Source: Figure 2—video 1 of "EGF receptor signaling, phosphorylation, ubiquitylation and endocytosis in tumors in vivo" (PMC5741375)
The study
The authors used genome editing to tag endogenous EGF receptor (EGFR) with GFP in human oral squamous carcinoma HSC3 cells, grew these cells as tumors in athymic nude mice, and examined receptor activity and trafficking in the tumors and in cultured cells.

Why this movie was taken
It is part of the basic description of the receptor in living tumors, with no EGF or drug treatment described for it. A flank tumor in an anesthetized mouse was exposed through a skin cut, held steady to limit motion from heartbeat and breathing, and imaged by multiphoton microscopy (25x water objective, 800 nm excitation). Green is EGFR-GFP; some of the EGFR in these cells is untagged and not visible. Single panel, several cells in view, about 5 min. The caption gives one image every 5 s, the methods 1/4 frame per second; use the printed clock. No scale bar is shown in the supplied frames.

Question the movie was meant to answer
Where is EGFR-GFP in the cells of a living tumor, and does its distribution change over a few minutes?

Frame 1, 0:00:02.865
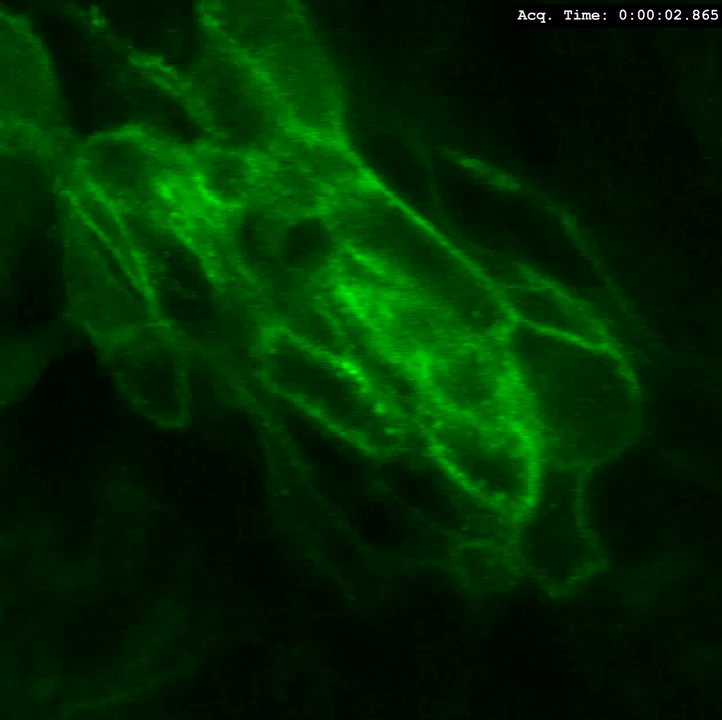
These HSC3 carcinoma cells sit packed together in a living tumor, carrying EGFR, a receptor tyrosine kinase that spans the plasma membrane and binds EGF-family ligands. In cultured cells, unoccupied receptor internalizes slowly and mostly recycles, so it resides largely at the surface; ligand drives dimerization, phosphorylation and Cbl-mediated ubiquitylation, and receptors then enter quickly through clathrin-coated pits and collect in endosomes within minutes. Because GFP marks receptor made from the endogenous gene, distribution should approximate natural expression levels, though untagged receptor goes unseen. No ligand or drug is added, so the movie asks what the tumor's own environment does to EGFR.

At the start, much of the receptor lines cell borders, tracing elongated, closely apposed cells and a sharp junction where several meet; at such contacts two membranes probably add their signal. The broader bright patches in the central cells may be membrane folded or cut obliquely, or receptor in internal compartments; one section cannot separate these. Rounded dark areas within cells are probably nuclei or vacuoles. A few bright puncta lie beside the border of one elongated cell, possibly endosomes, but they are a minority. This pattern suggests a mainly surface pool without massive internalization, though it cannot reveal whether receptors are active or cycling.

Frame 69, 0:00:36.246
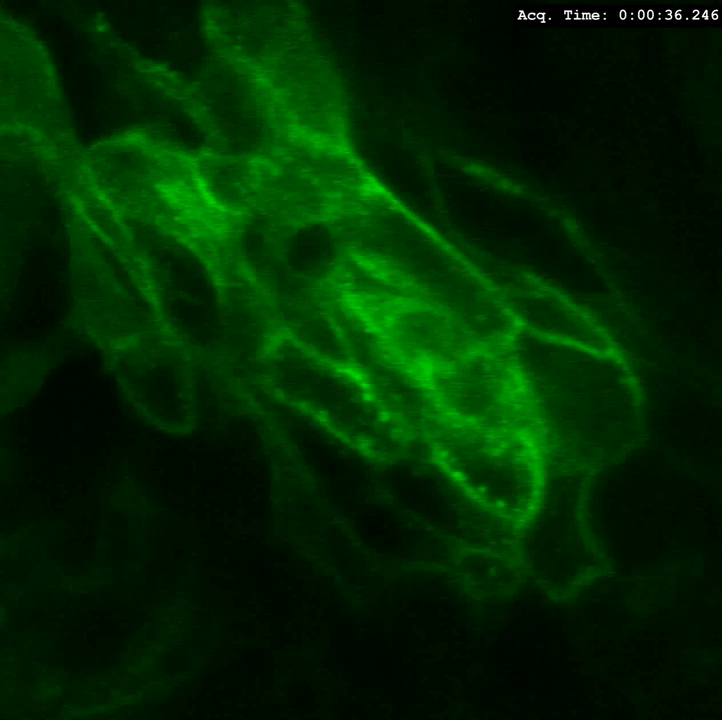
EGFR stays mostly at the tumor cell surface over these 33 seconds: the long shared border and the junction at its end keep their signal, and no cell visibly empties its membrane into the interior. Cells treated with a saturating ligand dose in culture need minutes to move receptor inward, so this short stability does not exclude slow uptake and recycling.

EGFR along the lower border of the elongated cell now looks beaded, with distinct puncta on or just inside the membrane. The beads inside the neighboring cell's lower border were already there at the start and only sharpen, and a first punctum comes into view in the small cell at the cluster's edge. These could be early endosomes, coated pits or small membrane folds. Because the round dark compartment also sharpens and the tissue shifts slightly, a small change in focal plane probably contributes, so the beads are not proof of new endocytosis.

In a central cell, a rounded dimmer area emerges inside the bright patch, probably the nucleus. That favors some receptor in the surrounding cytoplasm, perhaps in secretory or endosomal membranes, though obliquely cut surface remains possible.

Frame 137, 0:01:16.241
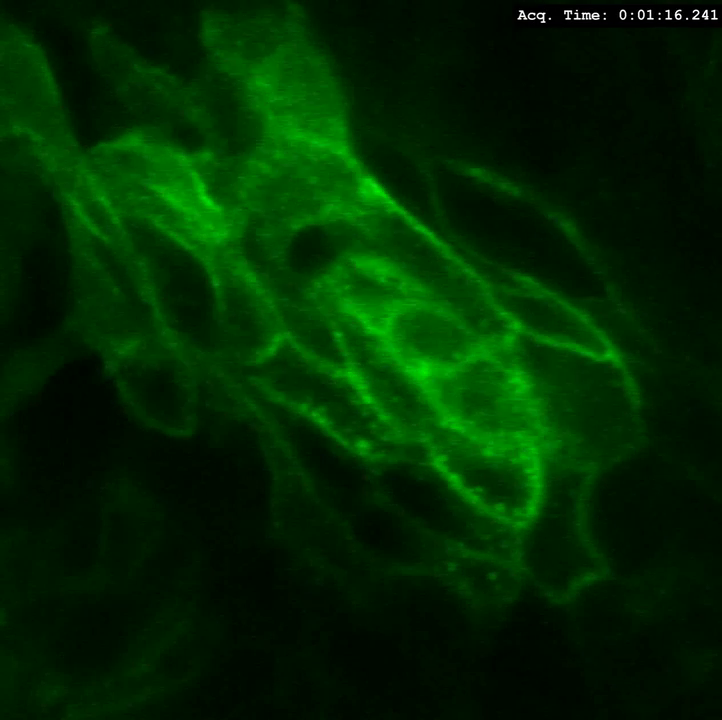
EGFR still holds its surface distribution past the first minute: the long shared border and its junction stay lined, and no wave of receptor moves inward. If the tumor supplies ligand, it is probably too little or too steady to drive synchronous internalization, although balanced uptake and recycling would look the same.

The central cell's dim oval now has a crisp rim, and a second, fainter oval lies beside it. These are probably nuclei surrounded by receptor-bearing cytoplasm, which strengthens the case for an internal pool in ER, Golgi or endosomes; a closely apposed cell surface could also draw such a rim. The nearby round compartment is much darker, so it may be a vacuole or lumen instead.

Puncta persist along the lower borders, and a few show in the small cell at the cluster's edge without clearly accumulating. Meanwhile a curved border in the upper cells fades gradually into diffuse signal, so slow focal drift, rather than receptor loss, probably explains much of the change.

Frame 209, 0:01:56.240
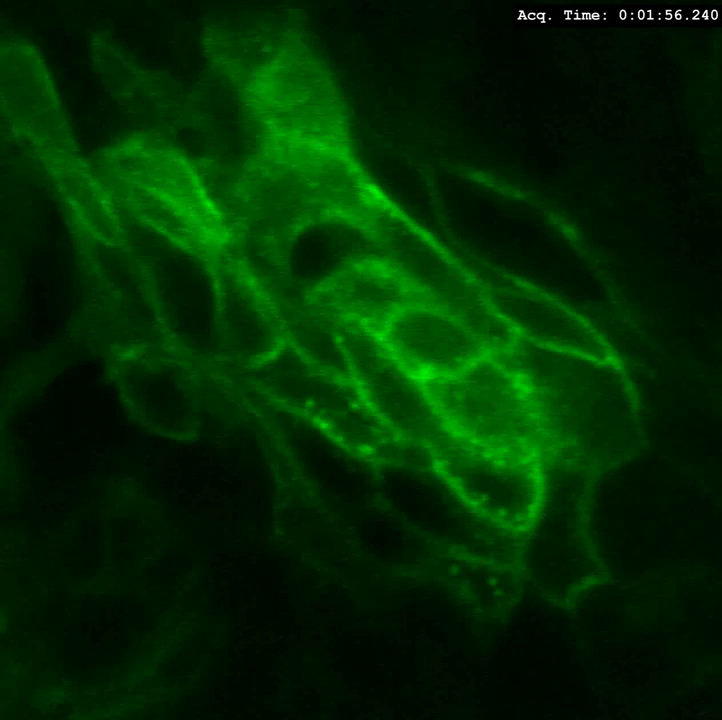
EGFR keeps its mainly surface distribution through nearly two minutes: the long border and junction stay lined, and no cell shifts its receptor inward. Any ligand-driven uptake here is therefore too slow, too weak or too well balanced by recycling to change the overall pattern.

Puncta along the lower border of the elongated cell stand out more separately, and a few sit just inside it. That position favors endosomes over membrane folds for some of them, but the small cell at the cluster's edge still holds only a few, so there is no general accumulation.

The central oval's rim is now a smooth line that appears to continue into the border reaching the outer junction. My earlier reading of this oval as a nucleus is less secure: the rim could be plasma membrane around a separate cell. The dark compartment gradually widens into a crescent against the neighboring bright rounded profile. Because many outlines sharpen together, a shifting optical section explains this better than swelling; it could be a vacuole, lumen or displaced nucleus.

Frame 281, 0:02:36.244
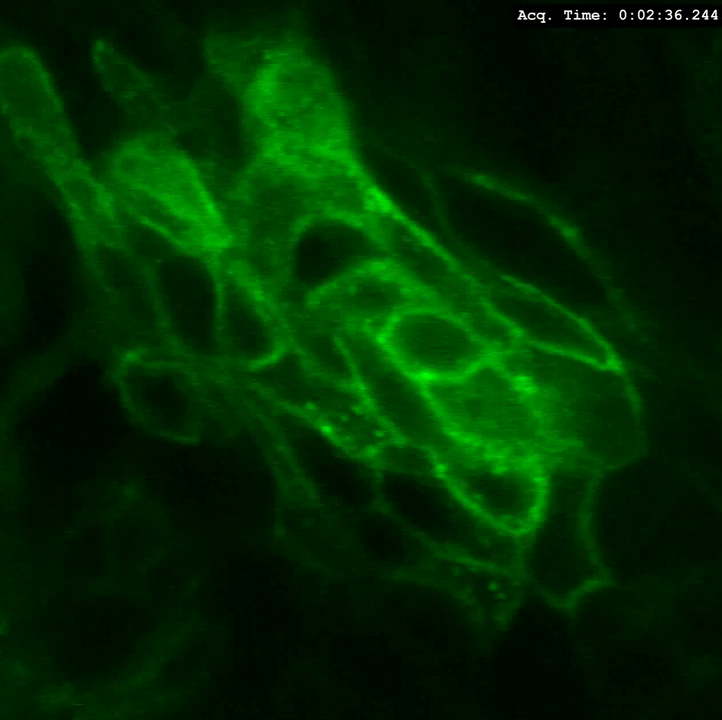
EGFR keeps its surface-dominated distribution past two and a half minutes, with cell borders and the outer junction still lined, so there is still no sign of a synchronized, ligand-driven wave of uptake.

In the narrow elongated cell, puncta now lie farther from the lower border, some across the cell toward its opposite side. That strengthens the endosome reading for these, because coated pits would stay at the membrane. The neighboring cell does the reverse: the beads along its lower border give way to a smoother line, and the small edge cell keeps only a few. Gains in one cell and losses in another suggest endosomes moving through the optical section, or the section itself shifting, rather than a tumor-wide response.

The central oval's rim is sharper and its interior dimmer, and the dark compartment gains a clearer upper edge. Both could be receptor-lined membranes, but gradual focal drift probably contributes, and a nucleus remains possible for either.

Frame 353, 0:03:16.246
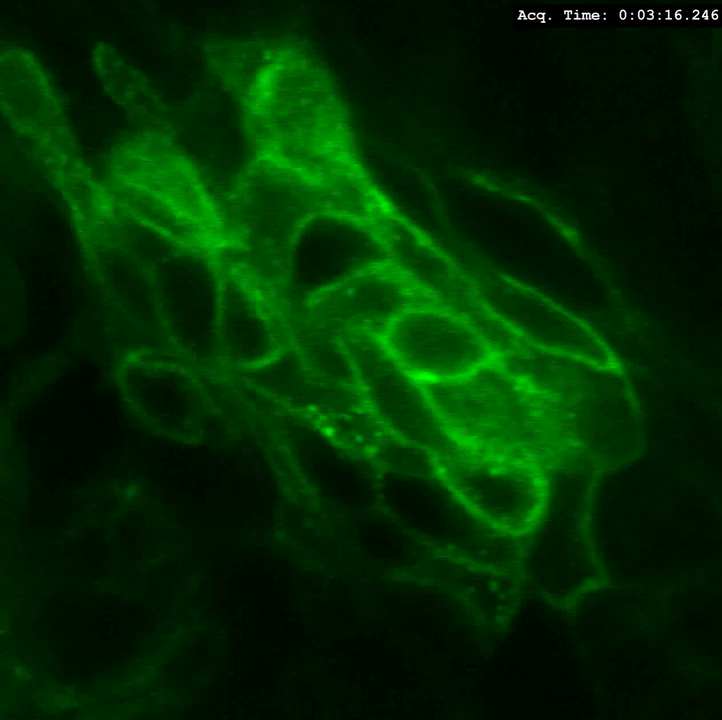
EGFR remains mostly at the cell surface past three minutes, so the tumor still shows no synchronized uptake. The upper part of the long border now opens into two receptor-lined edges around a narrow dim strip, and the short border that tied the central oval's rim to the outer junction drops out, leaving a gap. What looked like one line is probably closely apposed membranes, perhaps with a thin cell process between them, which supports the idea that its brightness partly reflects stacked surfaces rather than locally concentrated receptor.

In the narrow elongated cell, distinct puncta rise from about seven to nine or ten as new ones come into view near the lower border and in mid-cell, while most earlier ones remain. The brightest can be followed for more than a minute and hardly move relative to the cell, so if they are endosomes they are tethered or slow; fast vesicles would be lost between images five seconds apart. The small edge cell gains a short row of puncta along one side, reaching five or six.

The central oval and the arch over the dark compartment become rounder and smoother together, as does a separate loop at the cluster's margin. Slow focal drift explains this better than simultaneous shape changes in separate cells, and it may also bring the extra puncta into the section.

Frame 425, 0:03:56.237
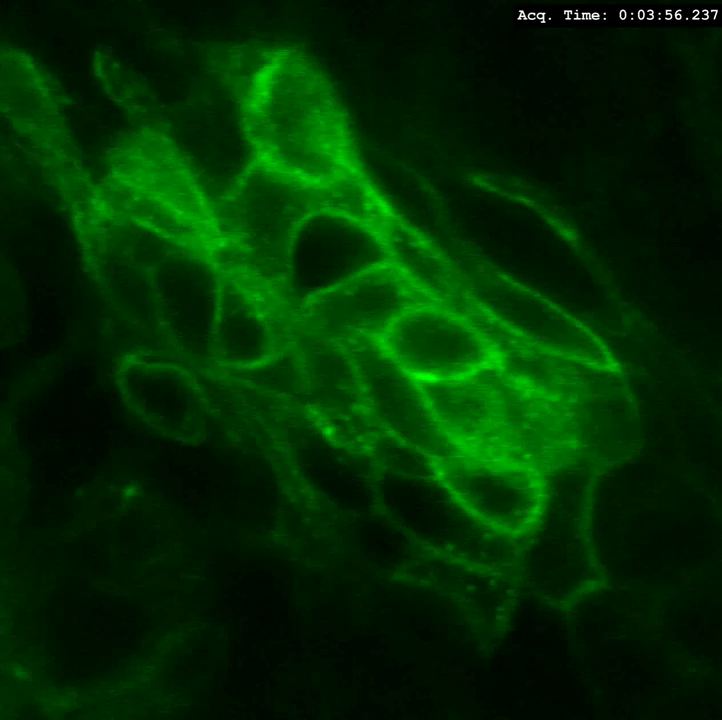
EGFR keeps its surface-dominated pattern as the movie nears four minutes, and membranes that looked diffuse now resolve as borders. The upper cell, earlier a broad bright patch, gradually gains a lined lower edge around a dimmer interior, and a thin border leads from it toward the neighboring cells. At least part of that patch was therefore probably obliquely cut surface rather than an internal receptor pool.

The dark compartment is now enclosed by a smooth arch and a straighter lower border. Its interior is darker than the central oval's, so a vacuole, lumen or cell with little tagged receptor seems likelier than a nucleus. Below it, a dim oval emerges inside a receptor-bearing cell, probably a nucleus.

Puncta in the narrow cell peak at about ten around 3:26, then blur and thin to five or six. The small edge cell does not follow: it keeps five or six, and more of its pointed end comes into view. Outside the cluster, a lone spot brightens by about half; it could be receptor or autofluorescence coming into focus. Loss in one cell alone could be local recycling or degradation, but because other outlines sharpen meanwhile, a section moving past the endosomes is the simpler explanation.

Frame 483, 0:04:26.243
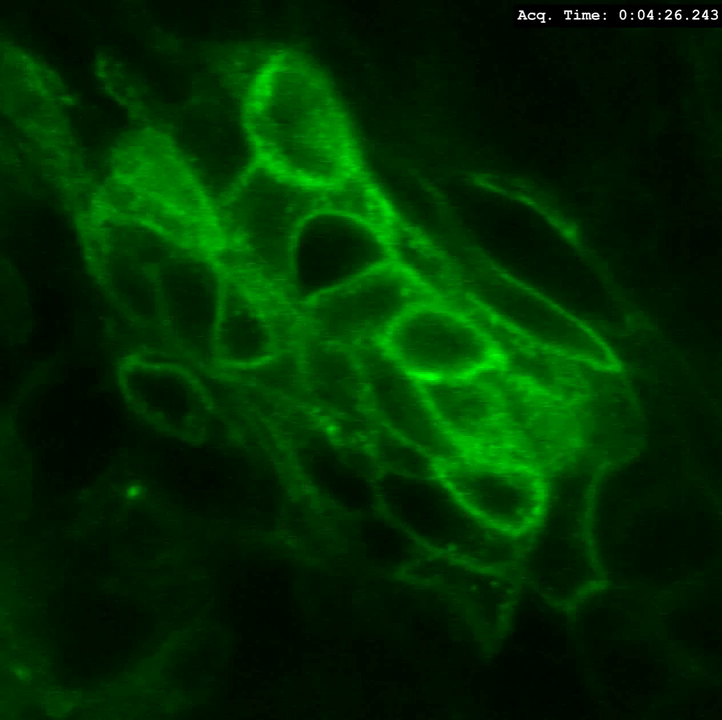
EGFR stays mainly at the surface of these tumor cells through nearly four and a half minutes, again with no coordinated uptake. Borders around the central oval and the dark compartment barely change. The upper cell completes a receptor-lined outline around a dimmer interior, which further supports reading its earlier brightness as partly obliquely cut membrane.

In the broad bright region below the central oval, a dim oval and a faint curved edge beside it become clearer. This probably separates two overlapping cells, one perhaps with its nucleus in view, so some of that haze is likely stacked surface too, although an internal receptor pool is not excluded.

Puncta now change in opposite directions in separate cells. The narrow cell's cluster dims to about two or three, while the loop-shaped cell at the cluster's margin gains several beads just inside its lower border, previously smooth; the small edge cell keeps about three. The new beads are probably endosomes or small membrane folds. A gain in one cell beside a loss in another, within 30 seconds, fits a section leaving one set and entering another better than a tumor-wide wave of uptake, recycling or degradation, although local trafficking cannot be excluded.

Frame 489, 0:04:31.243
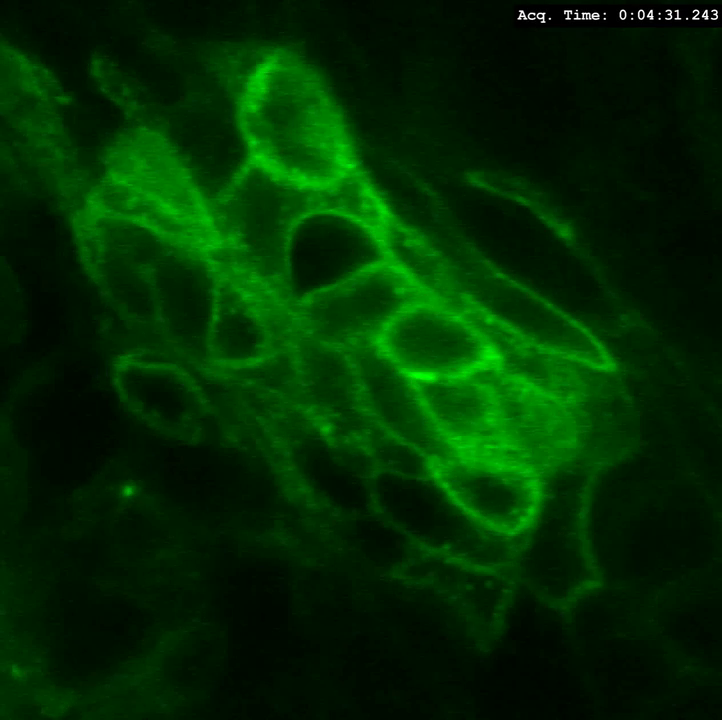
EGFR does not visibly redistribute in these five seconds. Cell borders, the rim around the central oval and the arch over the dark compartment keep their shape and receptor lining, and the remaining puncta neither multiply nor gather. The whole cluster shifts slightly together, isolated bright spot included, which fits tissue motion, perhaps from breathing, rather than carcinoma cells migrating.

So little change is expected on this timescale: in cultured cells, even strongly stimulated receptor takes minutes to move from surface to endosomes. The more informative result is that the mainly surface pattern has now lasted about four and a half minutes. Receptor activation in this tumor is therefore probably low, or uptake is balanced by recycling and delivery of new receptor. Location alone cannot separate these; that would need a readout of EGFR phosphorylation or ubiquitylation, or a test that blocks or adds ligand.

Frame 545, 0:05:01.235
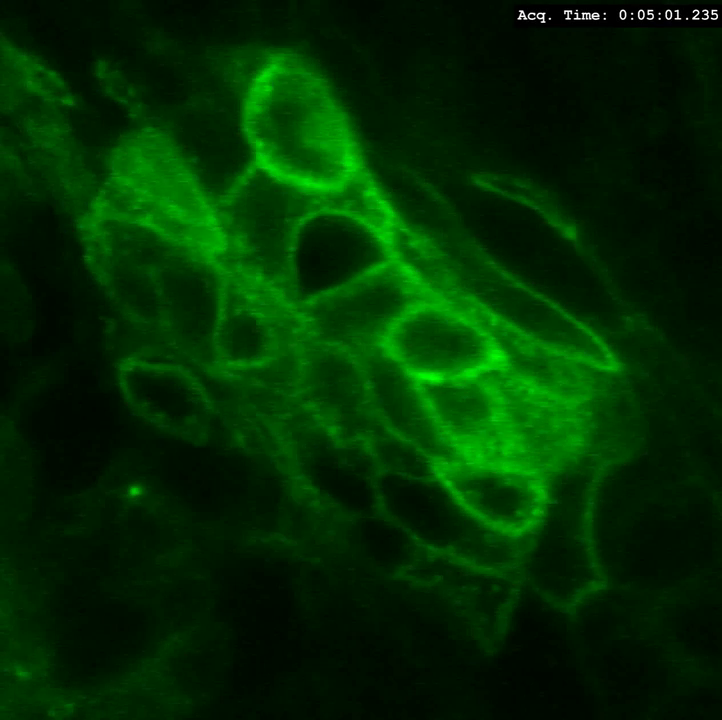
EGFR ends the five-minute recording where it began, mainly at the surface of these tumor cells. Over the last 30 seconds the border of the upper cell, the arch over the dark compartment and the central oval's rim all stay lined. Puncta remain uneven: the narrow cell shows about one and the small edge cell only one or two, whereas the loop-shaped cell at the margin keeps a row of beads inside its lower border, in nearly fixed places. Those beads mark a possible local endosome pool, not a response shared by the tumor.

In the small wedge-shaped cell beside the central group, the dim interior gradually becomes smaller and rounder within a wider receptor-bearing zone. It is probably a nucleus, or a cell cut nearer its top or bottom; thin borders in the cell next to it fade meanwhile, so a shifting section explains this better than receptor moving inward.

The tumor thus appears to hold EGFR near a steady state, with no net internalization that the frames can show. In cultured HeLa cells occupied receptor enters at about 0.5 per minute [PMC6533059], so five minutes would be long enough to see a strong, synchronous ligand response, but not to exclude slow or continuous signaling by a small occupied fraction.

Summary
EGFR carries growth signals from the tumor's surroundings into the carcinoma cell. In cultured cells, unoccupied receptor stays largely at the plasma membrane, and ligand-bound receptor enters through coated pits and reaches endosomes within minutes. In this tumor, EGFR-GFP lines cell borders at 0:00:03 and still does at 0:05:01, with no cell emptying its surface inward. Puncta, probably endosomes in part, come and go cell by cell: those in the narrow cell rise to about ten near 0:03:26 and fall to about one by 0:05:01, those in the small edge cell reach five or six by 0:03:16, and beads appear in the loop-shaped cell at the margin only by 0:04:26. Meanwhile the upper cell's broad patch resolves into a lined outline, the dark compartment and central oval gain smooth rims, and the long shared border and its junction come apart into separate edges by 0:03:16. Such changes across separate cells point to a drifting optical section, so gain or loss of puncta need not mean uptake, recycling or degradation. The simplest reading is a near-steady surface pool: few occupied receptors, or uptake balanced by recycling and new delivery. A commentary on this study reports mostly surface receptor with a minor fraction in early endosomes, an estimated 30-100 pM of effective ligand and low occupancy, yet ERK signaling at 75-80% of its maximum [PMC5754200]; a quiet distribution therefore does not mean a silent receptor.

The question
The movie answers it partly. Location is fairly clear: EGFR-GFP is mainly at the cell surface, with a minority in puncta, as 0:01:16, 0:03:16 and 0:05:01 show. Diffuse signal remains ambiguous; the upper cell's patch proved at least partly obliquely cut membrane by 0:04:26, while haze below the central oval could still include internal receptor. As for change, comparing 0:00:03 with 0:05:01 shows no large, coordinated redistribution. Smaller changes cannot be settled, because puncta appear in some cells and vanish from others as the section shifts; the study's second recording likewise shows puncta emerging in one cell while outlines around it change. The movie does not show whether receptors are active, and untagged EGFR is unseen.

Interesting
Puncta are unevenly shared and, where they can be followed, nearly still: in the narrow cell several bright ones keep their places for one and a half to three minutes. This could mean tethered endosomes, with local ligand or differences in endocytosis between cells, but sectioning explains the uneven sharing equally well, and fast vesicles would be missed at one image every five seconds. I am fairly confident of the stillness, not of its cause. Fast z-stacks with an endosome marker, then EGFR or ligand blockade, would test it.

The dark compartment at 0:04:26 has a smooth, receptor-lined boundary. It could be a lumen, a vacuole, or a cell without detectable EGFR-GFP. I am confident of the boundary, not its contents. Membrane, nuclear and extracellular dyes with z-stacks would distinguish these.

The central oval's complete rim and dim interior by 0:03:16 raise the possibility of one cell wrapped by or inside another, though a closely packed cell or a nucleus surrounded by cytoplasm is at least as likely. Confidence is low; a nuclear stain, mosaic membrane labels and three-dimensional reconstruction would settle it.

